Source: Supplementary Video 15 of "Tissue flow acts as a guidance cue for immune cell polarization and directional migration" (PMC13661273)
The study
The authors culture explants of the anterior ventral blood island (ectoderm plus mesoderm) from stage-18 Xenopus laevis embryos on fibronectin, and ask how EM cells, the first embryonic immune cells, find their direction of movement.

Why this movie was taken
It compares explants on normally coated dishes (left, "Control condition"; 10 µg/ml fibronectin) and thinly coated dishes (right, "Diluted fibronectin"; about 0.5–0.6 µg/ml). This is a computed map, not raw fluorescence. Labelled cells were segmented, made binary and analysed by particle image velocimetry (PIVlab). The dark shapes are probably segmented dextran-labelled EM cells; a companion movie probably shows ectodermal nuclei, but the caption does not say which is which. Arrows are velocity vectors. Colour gives vector direction from -180° to 180° (x axis right, y axis down), so the two ends of the scale are the same direction. Colour also fills areas without segmented cells. Explants were generally imaged every 5 min for 15–20 h; no clock or scale bar is shown.

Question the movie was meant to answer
How are the cells' directions of movement arranged across each field, and how do they change over time, on the two coatings?

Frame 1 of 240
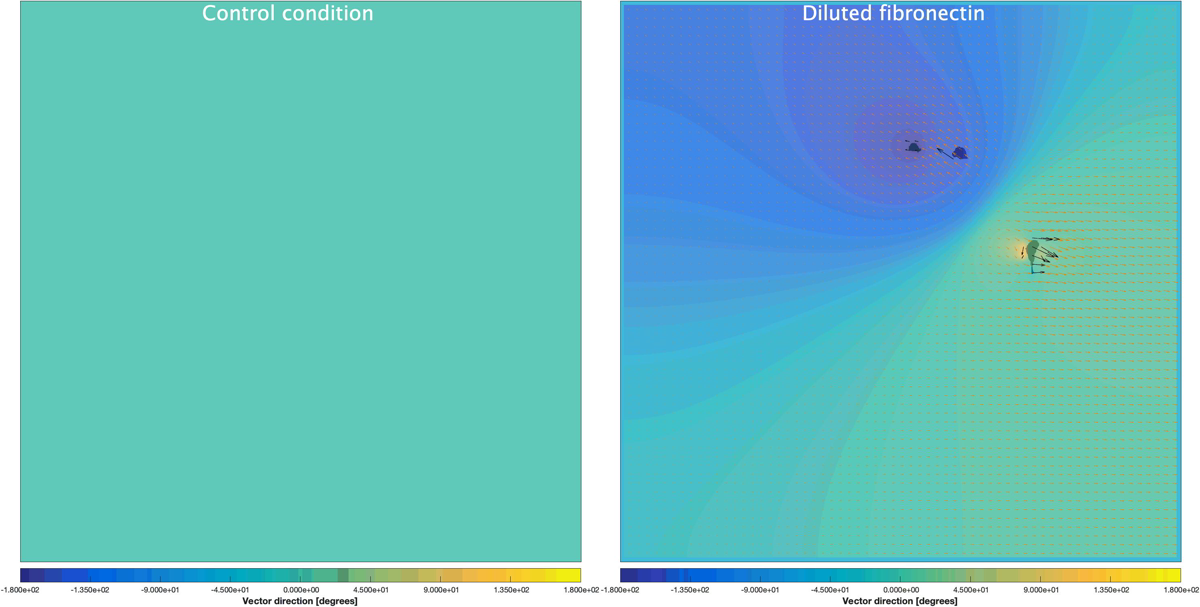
The explant pairs two tissues of the anterior ventral blood island: mesoderm, which produces embryonic myeloid (EM) cells, and the ectoderm that covers it. In culture, ectoderm generally spreads by gripping fibronectin through integrins such as α5β1, while EM cells leave the mesoderm and disperse as individually motile cells. Thinning the fibronectin should weaken adhesion and traction, and so probably ectodermal spreading as well. The experiment can therefore probe whether EM cells set their own direction or take it from the substrate or the expanding tissue around them.

At the start, neither explant shows an organised migrating population. On diluted fibronectin only three objects are segmented, probably EM cells or small clusters. Two neighbours carry vectors pointing broadly one way, and the third, larger object carries vectors pointing roughly the opposite way, so they are moving apart. That could be early outward dispersal, but three objects cannot separate this from random motility or shape change. The smooth gradient between them is interpolated, not tissue flow.

The control has no segmented cells and no arrows. Its uniform fill sits near 0°, probably a default value, so it says nothing about direction. Its labelled cells probably have not yet emerged or passed the segmentation threshold.

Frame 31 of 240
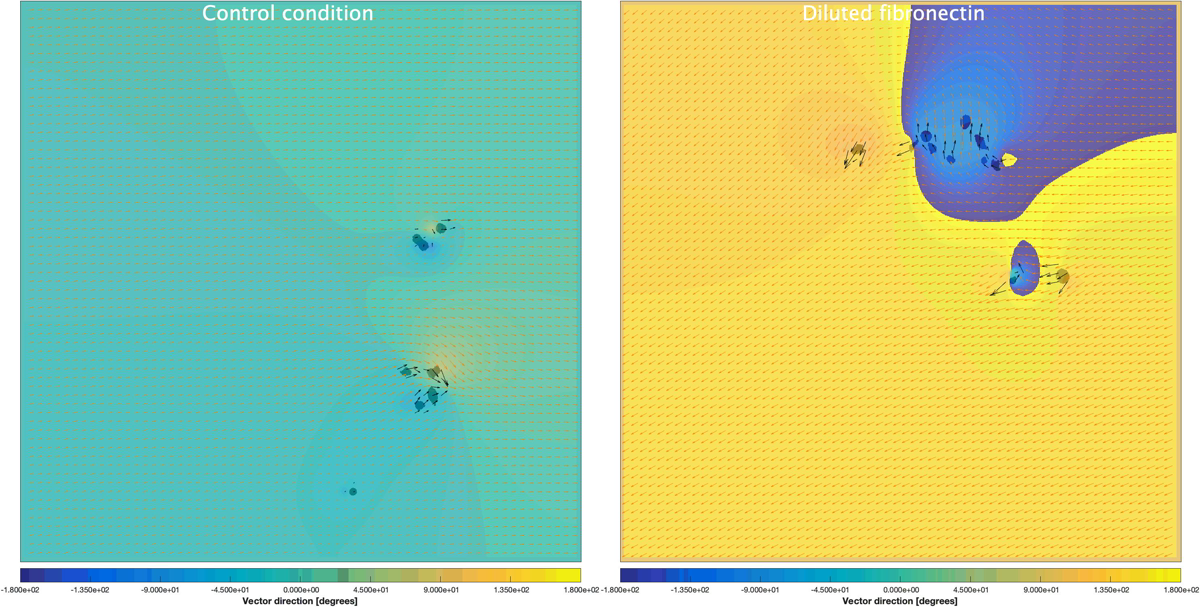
More labelled cells, probably EM cells, are appearing on both coatings, but their headings have no shared or lasting direction yet. The control goes from none to about seven, mostly in two loose groups, plus a small lone object that does not move at all once it settles. Diluted fibronectin still holds only a few until late in the interval, then shows roughly ten, one lying well apart from its neighbours. The cells are probably loosening from the mesoderm and becoming separately detectable; entry into focus or crossing the segmentation threshold could give the same rise.

Vectors turn repeatedly while most cells shift little, which fits local probing or shape change. Position is the better guide on diluted fibronectin: the distant cell creeps steadily outward by about three cell widths and the uppermost cell creeps the other way by about two, so the first objects do slowly draw apart. In the companion map of nuclei, apparently the same explants, the ectoderm is already heading outward, so these cells may be carried by, or moving with, early spreading. The sweeping direction change across the diluted field is extrapolated from a few cells, and its sharp boundary is only the ±180° wrap. So far, the coatings cannot be distinguished by directional order.

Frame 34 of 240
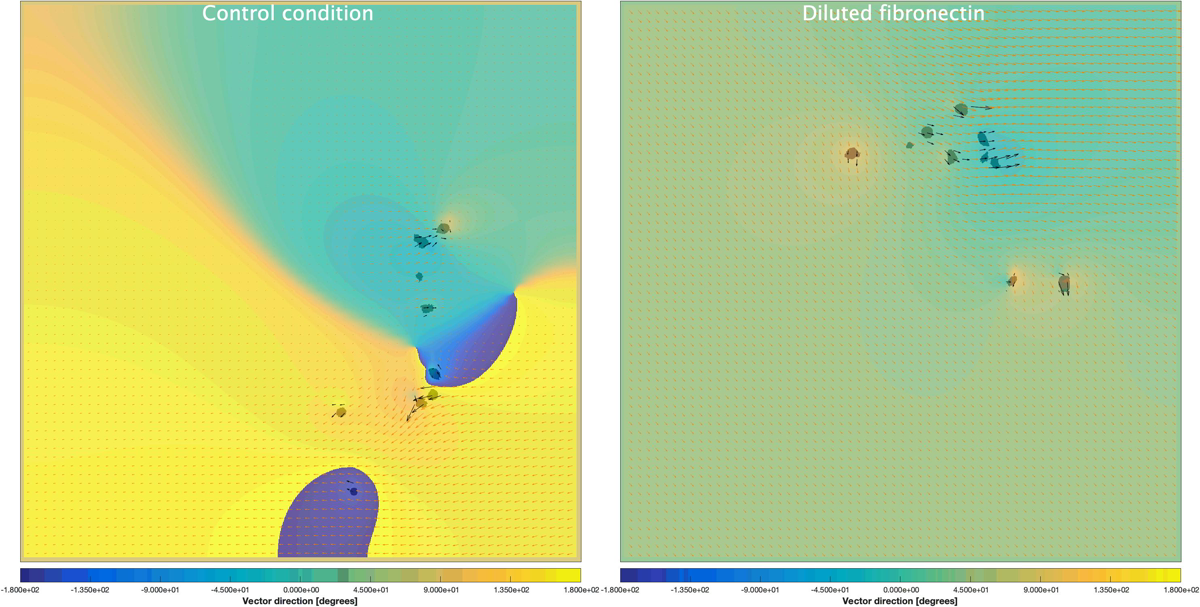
The labelled cells, probably EM cells, are still turning much faster than they travel, so neither coating yet shows lasting directional order. On control fibronectin, a few more are detected between and beside the two original groups. Several small ones last only a frame or two, so part of the rise in number is probably cells crossing the segmentation threshold or focal plane rather than true emergence. The lone control object reverses its vectors repeatedly although it has not moved by even a tenth of a cell width since it settled. It is also smaller than most cells and lies beyond the ectoderm in the companion map of nuclei, so it is more likely a stuck dead cell or debris than a probing one. Its vectors show how far outline jitter alone can swing a heading.

On diluted fibronectin, the loose cluster briefly shares a heading, but that heading swings by roughly a right angle or more over the interval, while the isolated cell and the separate pair end up pointing elsewhere. The cluster may be carried by small movements of shared tissue, and the differing vectors argue against uniform drift of the whole field. The large direction changes in empty areas are extrapolated from these few cells.

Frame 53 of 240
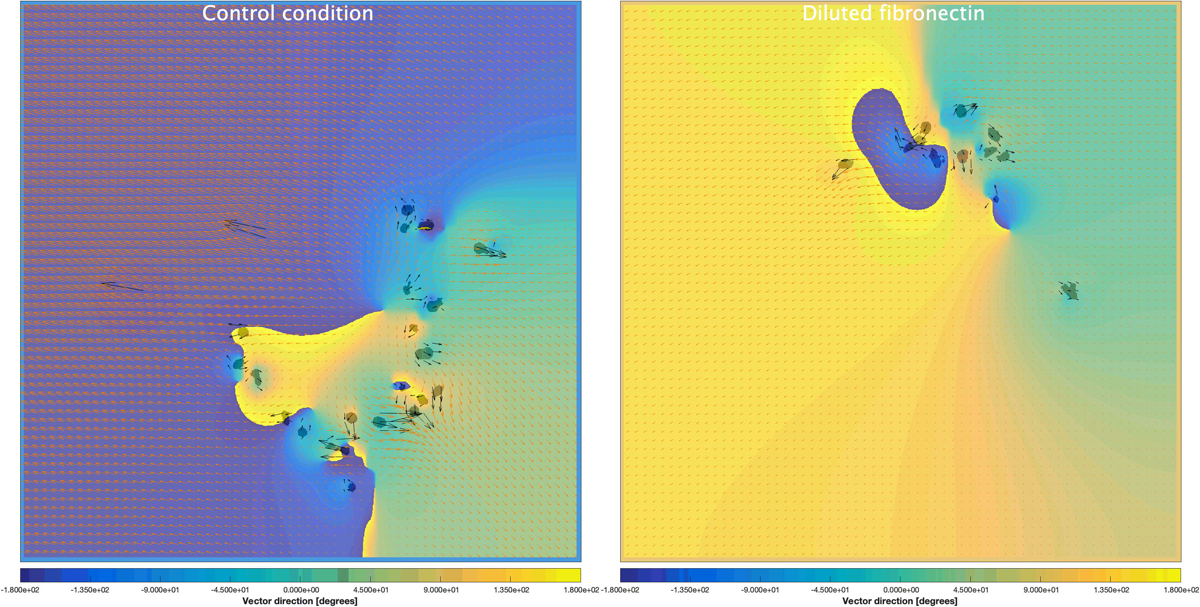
The control explant now shows its labelled cells, probably EM cells, more than doubling from about nine to a little over twenty. They occupy an open arc rather than a column, with several new ones appearing to one side late in the interval. Because those appear already in place, emergence from the mesoderm or entry into focus explains them better than a tracked outward march.

One control cell at the far edge of the upper group does move steadily away from its neighbours, by nearly four cell widths, fastest midway through the interval. This is the first plausible persistent migration on the control coating. Most others still turn within a few frames, and adjacent cells point in different directions.

On diluted fibronectin, about a dozen cells remain mostly in the original cluster, and the distant one barely moves. Weaker traction could limit spread, but a later start would look similar. The two longest control vectors have no visible cell beneath them, so the large field direction they set is probably a tracking error.

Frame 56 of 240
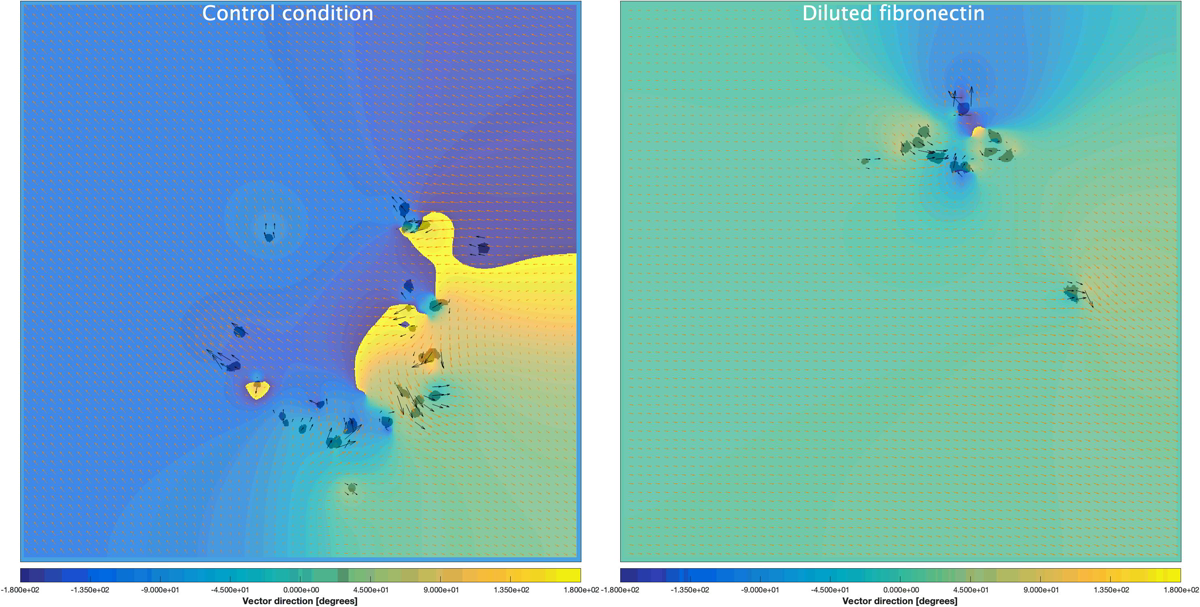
The labelled cells, probably EM cells, mostly keep probing in place on both coatings, and no lasting direction emerges. The control outlier, my earlier candidate for persistent migration, stops and its vectors reverse, so its run was short. Three cells along the opposite arm of the control arc briefly share an outward heading, but then diverge with little displacement. That fits independent, short-lived protrusions better than collective guidance.

On diluted fibronectin, cluster headings turn by roughly a right angle or more between frames while the distant cell stays put. The cell flanking the cluster is next detected slightly nearer to it, but this could be a different cell crossing the threshold.

I should correct one point: small objects do flicker at the bases of the two long control vectors. One reappears at the base of its arrow rather than farther along it, so the arrow was probably mismatched tracking, not fast migration.

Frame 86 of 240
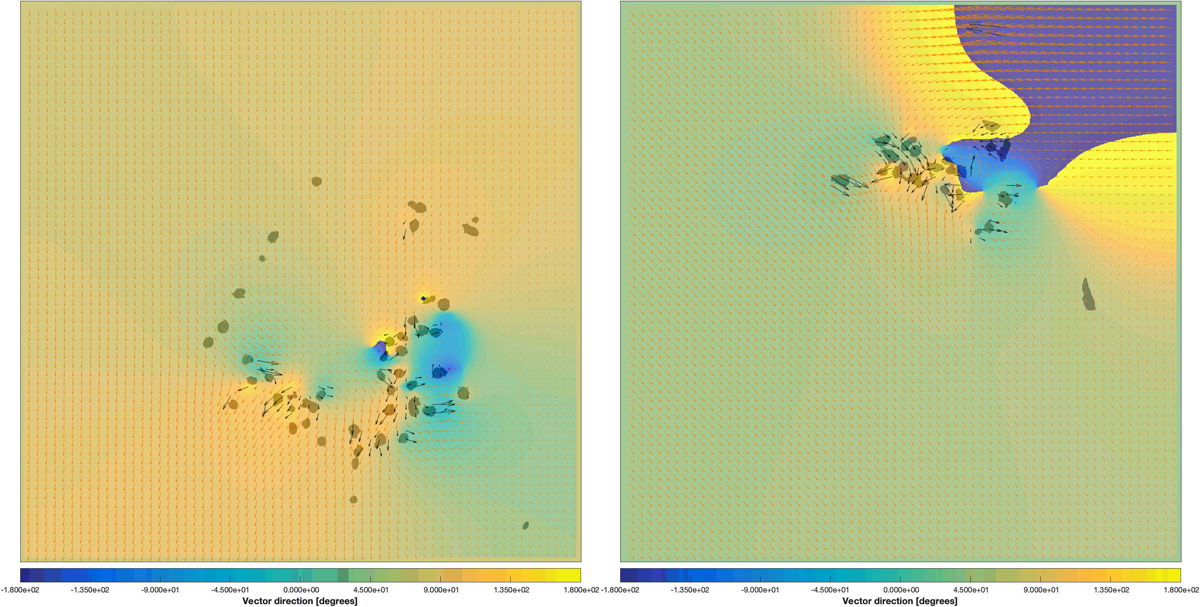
Labelled cells, probably EM cells, continue to accumulate on both coatings, and the control shows at most a first hint of outward order. Its count rises from a little over twenty to roughly forty, extending the arc into an incomplete ring with more single cells. Along the lower part of the ring, several side cells point away from the open centre and the bottom ones point outward. At this frame, however, cells with vectors lie mostly on the lower side and share a downward tendency, so outward order cannot be told apart from a common heading. In some frames of the last third of the interval, headings do match position better than chance, but the match comes and goes, and tracked cells gain little distance from the centre. That could be early radial dispersal, probably biased by free space or spreading tissue.

On diluted fibronectin, about twenty cells stay in a compact cluster with mixed headings. The increase favours a slow start as part of the earlier lag. The distant cell elongates with little displacement, so shape change is barely translating into travel.

Many control cells, and this distant one, carry no vectors, so their fill says nothing about heading. The long diluted vectors again lack a visible cell.

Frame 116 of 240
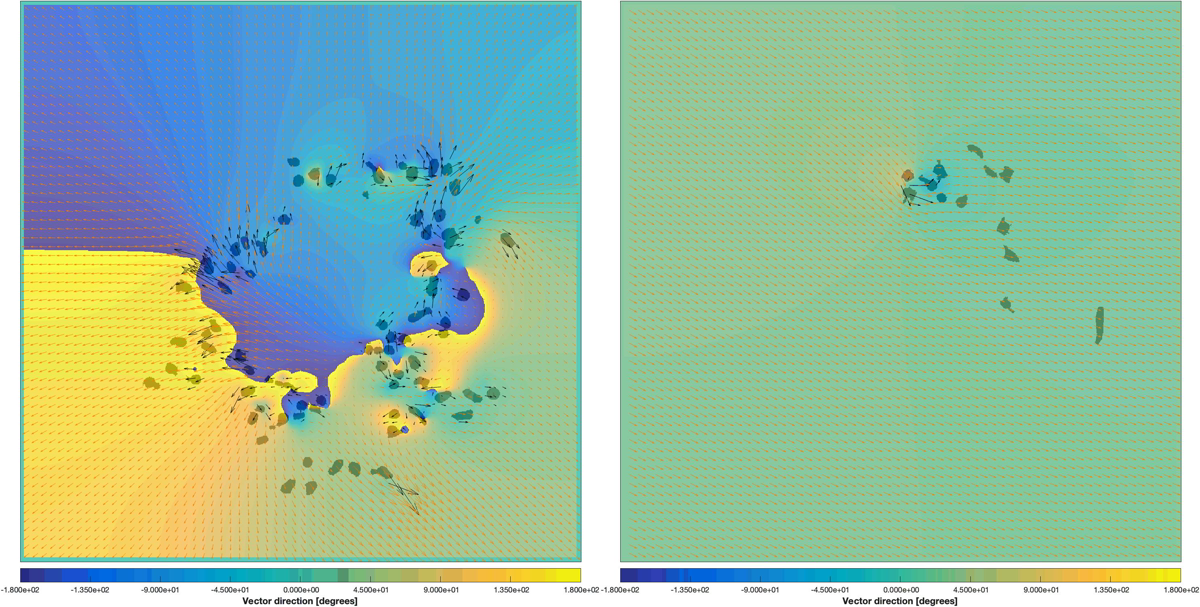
The control cells, probably EM cells, now disperse radially, turning the hint of outward order into a pattern. They rise from about forty to roughly seventy, and their incomplete ring fills in and nearly closes around a cell-poor centre while its outer edge advances by about two cell widths. Headings increasingly follow position, in nearly every frame of the last third of the interval: the flank beside the empty centre repeatedly points outward, and by the end much of the upper rim and opposite side do too. Order still lapses before that, and cells on the crowded inner side stay mixed. In the companion map of nuclei, apparently the same explant, the ectoderm has been spreading radially since the first frame, so EM order appears hours after the sheet's. Contact repulsion, free space or guidance by the ectoderm could each produce this pattern.

On diluted fibronectin, detected cells fall from about twenty to a dozen, strung out toward the distant cell. Detachment or loss of focus could explain the fall. The remaining cells do travel: the cluster and the distant cell move downward together by about two cell widths, keeping their separation. In the companion map, the ectoderm around them moves the same way, so the tissue is probably carrying them at least in part. Most cells there lack vectors at the end, so the uniform fill is extrapolation, not shared direction.

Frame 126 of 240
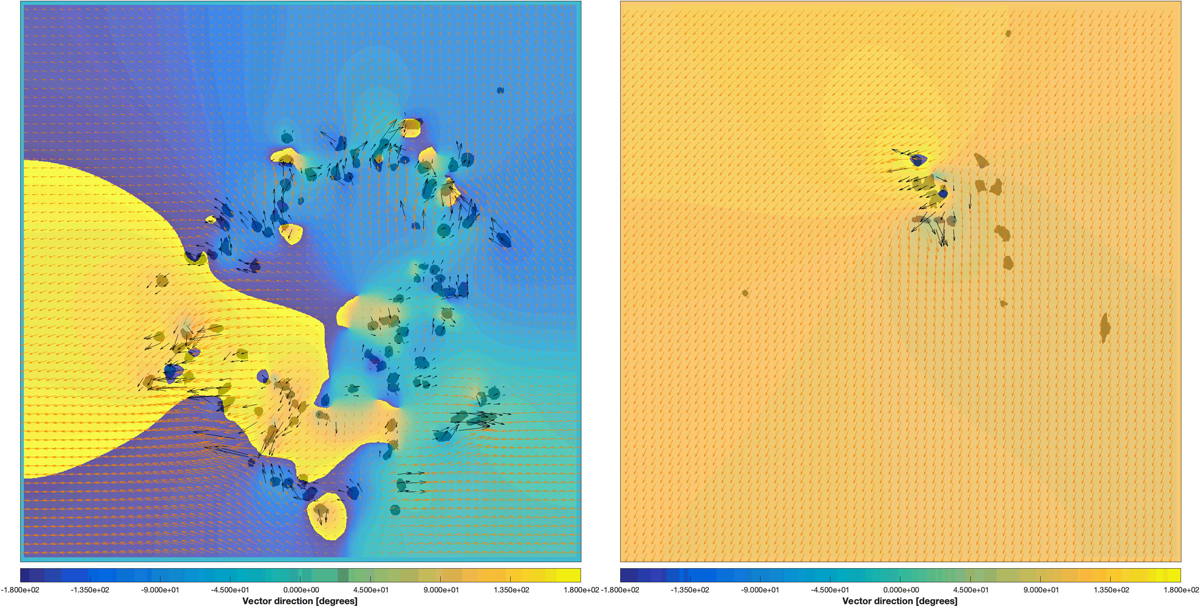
The control cells, probably EM cells, now hold a radial arrangement instead of showing it only in snapshots. Across the interval, the upper rim keeps heading up and away from the cell-poor centre and visibly shifts outward. The flank beside it also heads mostly outward, while the opposite lower side repeatedly turns outward. Tracked cells gain about one cell width of distance from the centre in ten frames, roughly three times the outward pace of the ectodermal nuclei in the companion map, so the sheet is not simply carrying them. This persistence implies a polarity cue tied to position, such as the spreading ectoderm, contact repulsion or free space. A uniform drift would not give different sectors opposite headings. Order is weaker at the bottom, which points outward early and then mixes, and some inner cells still head across or inward.

On diluted fibronectin, roughly the same dozen cells remain detected. The cluster turns from one heading to another and ends with neighbours diverging, yet it shifts downward as a group by nearly one cell width, while the distant cell has nearly stalled. That common shift, along the ectoderm's own movement in the companion map, fits tissue transport better than outward guidance. Isolated specks without vectors are probably floating debris or detached cells.

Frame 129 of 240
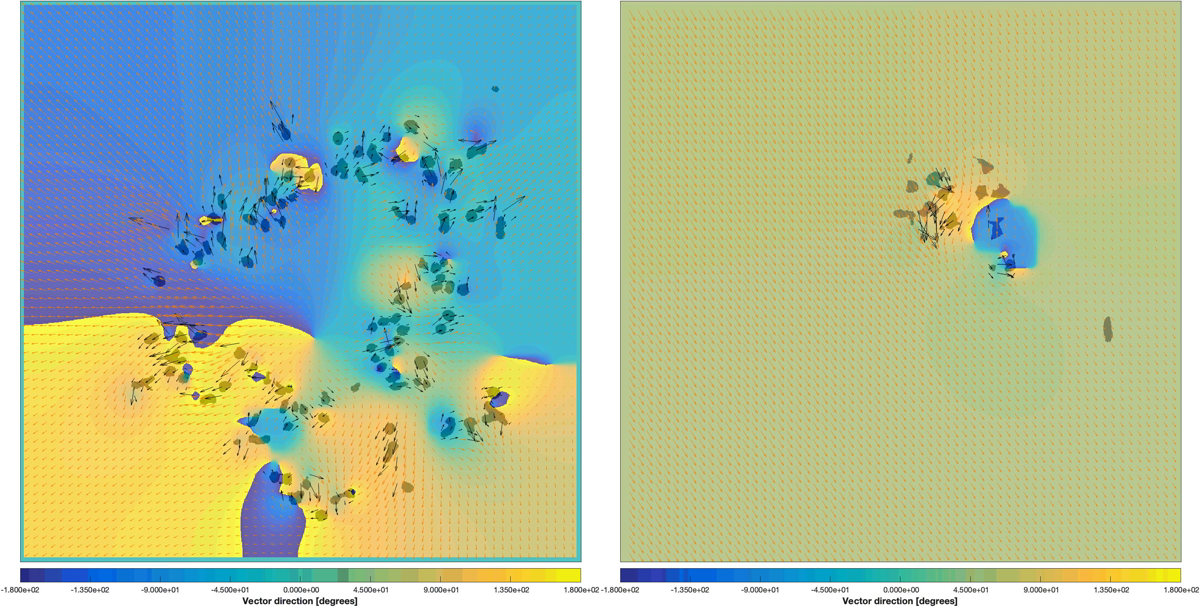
The control cells, probably EM cells, keep the broad radial order across this interval, but it is maintained by sectors rather than by every cell. The flank above the empty centre surges up and outward together for two frames, then its vectors shorten and fan apart, while the lower side nearest it keeps heading outward. A cell at the outer edge between them swings from one outward heading to another with little travel, as if a positional bias limits its turning without fixing one direction. The opposite lower group loses its outward alignment, and a small group near the bottom points inward until the last frame, when its headings break up and several neighbours point outward. Contact between crowded cells could scatter them this way.

On diluted fibronectin, a few more cells are detected beside the cluster, probably by crossing the segmentation threshold. Headings rotate and end opposed across the cluster, while the distant cell stays put. Reorientation there still produces no sustained spread.

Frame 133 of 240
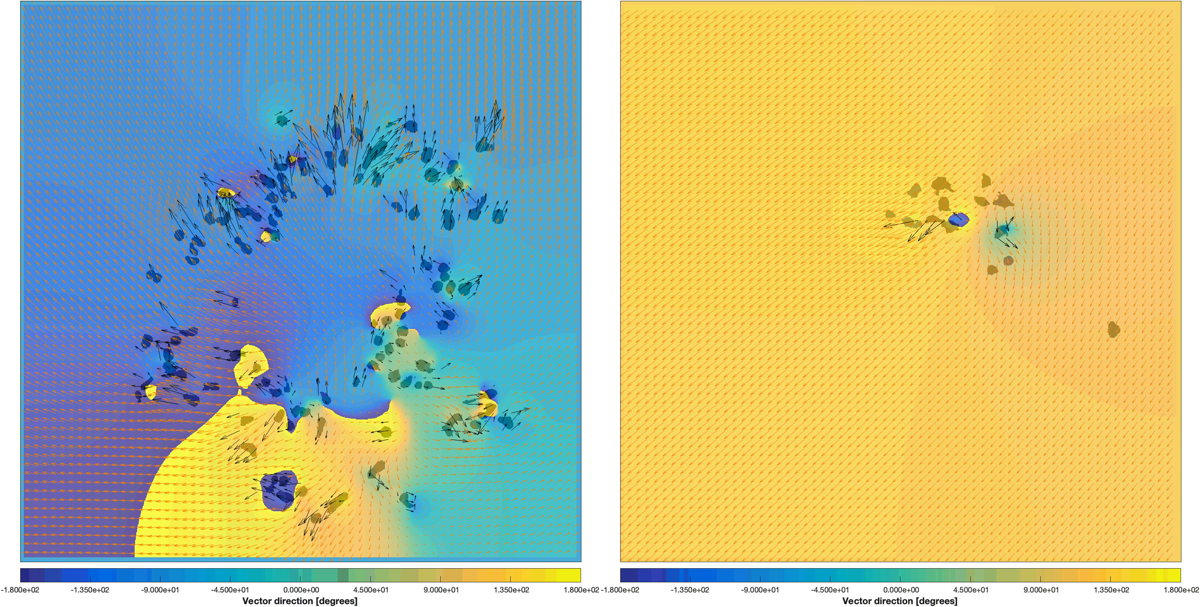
The control cells, probably EM cells, renew their outward push along the upper rim, so the fading I noted last was brief. The rim stays mostly outward, then its vectors lengthen over the last two frames and fan out with position, up-left on one flank and upright to up-right further round. The lower left side keeps a mainly outward heading, though its outermost cells briefly turn inward before most recover; the map's abrupt change there is largely the ±180° wrap. Bottom cells head down and outward until the last frame, when several turn sideways, while the inner right side remains mixed. Such brief dips need not be coordinated pulses, because a few dozen independently turning cells would produce them too. The bias that outlasts them still points to a sustained positional cue, such as contact repulsion or spreading ectoderm, which this map cannot distinguish.

On diluted fibronectin, the cluster briefly shares a downward heading, then breaks into differing ones. It does not spread, but most of its cells shift down by about half a cell width or more. The distant cell becomes compact with little displacement, probably retracting protrusions.

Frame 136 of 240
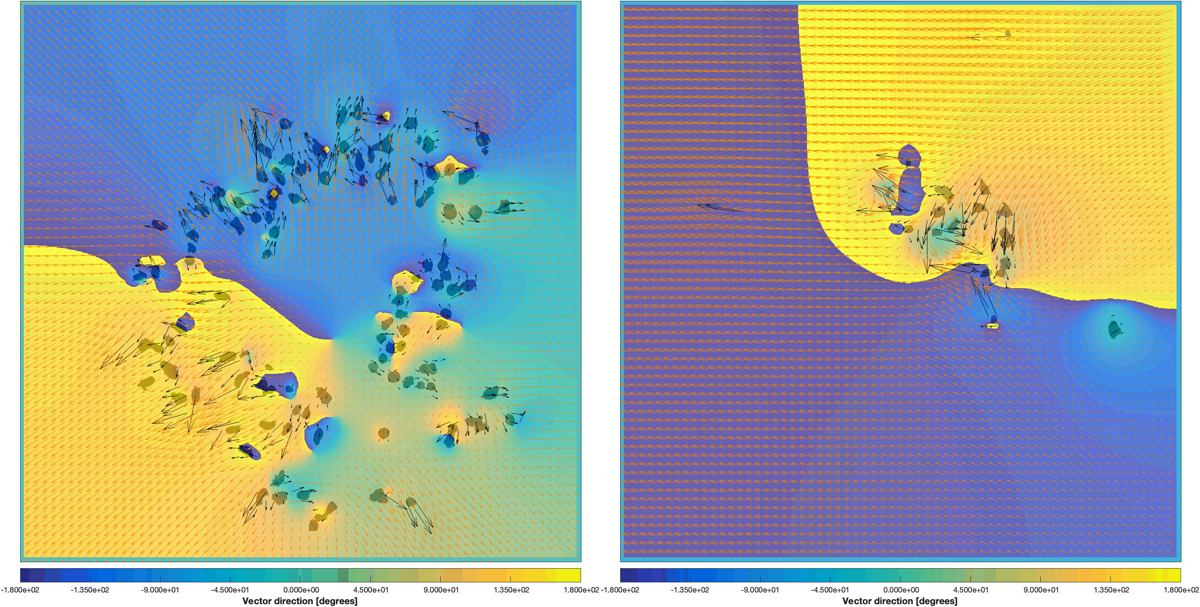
The control cells, probably EM cells, keep a broad radial pattern, and the left side changes most: from up-left at the start it swings round to a shared down-left heading. That turn starts patchily, and because both headings point away from the centre, it moves the cells from one outward direction to another rather than from inward to outward. Meanwhile, most of the upper rim keeps heading upward despite a brief lapse on its left part, the outermost right edge points right, and bottom-right cells point down and outward. Opposite headings around one cell-poor centre rule out uniform drift and fit a positional cue, such as spreading ectoderm or contact repulsion. The inner right side still leans inward and some bottom cells remain mixed, so the cue biases individuals rather than fixing them.

On diluted fibronectin, the cluster's headings lean downward and most of its cells shift that way by about half a cell width, without spreading. This follows the ectoderm's movement in the companion map, so it probably reflects tissue transport rather than jitter. The distant cell stays put, and the long leftward vector far from the cluster has no visible cell, so the field's sudden leftward sweep is not migration.

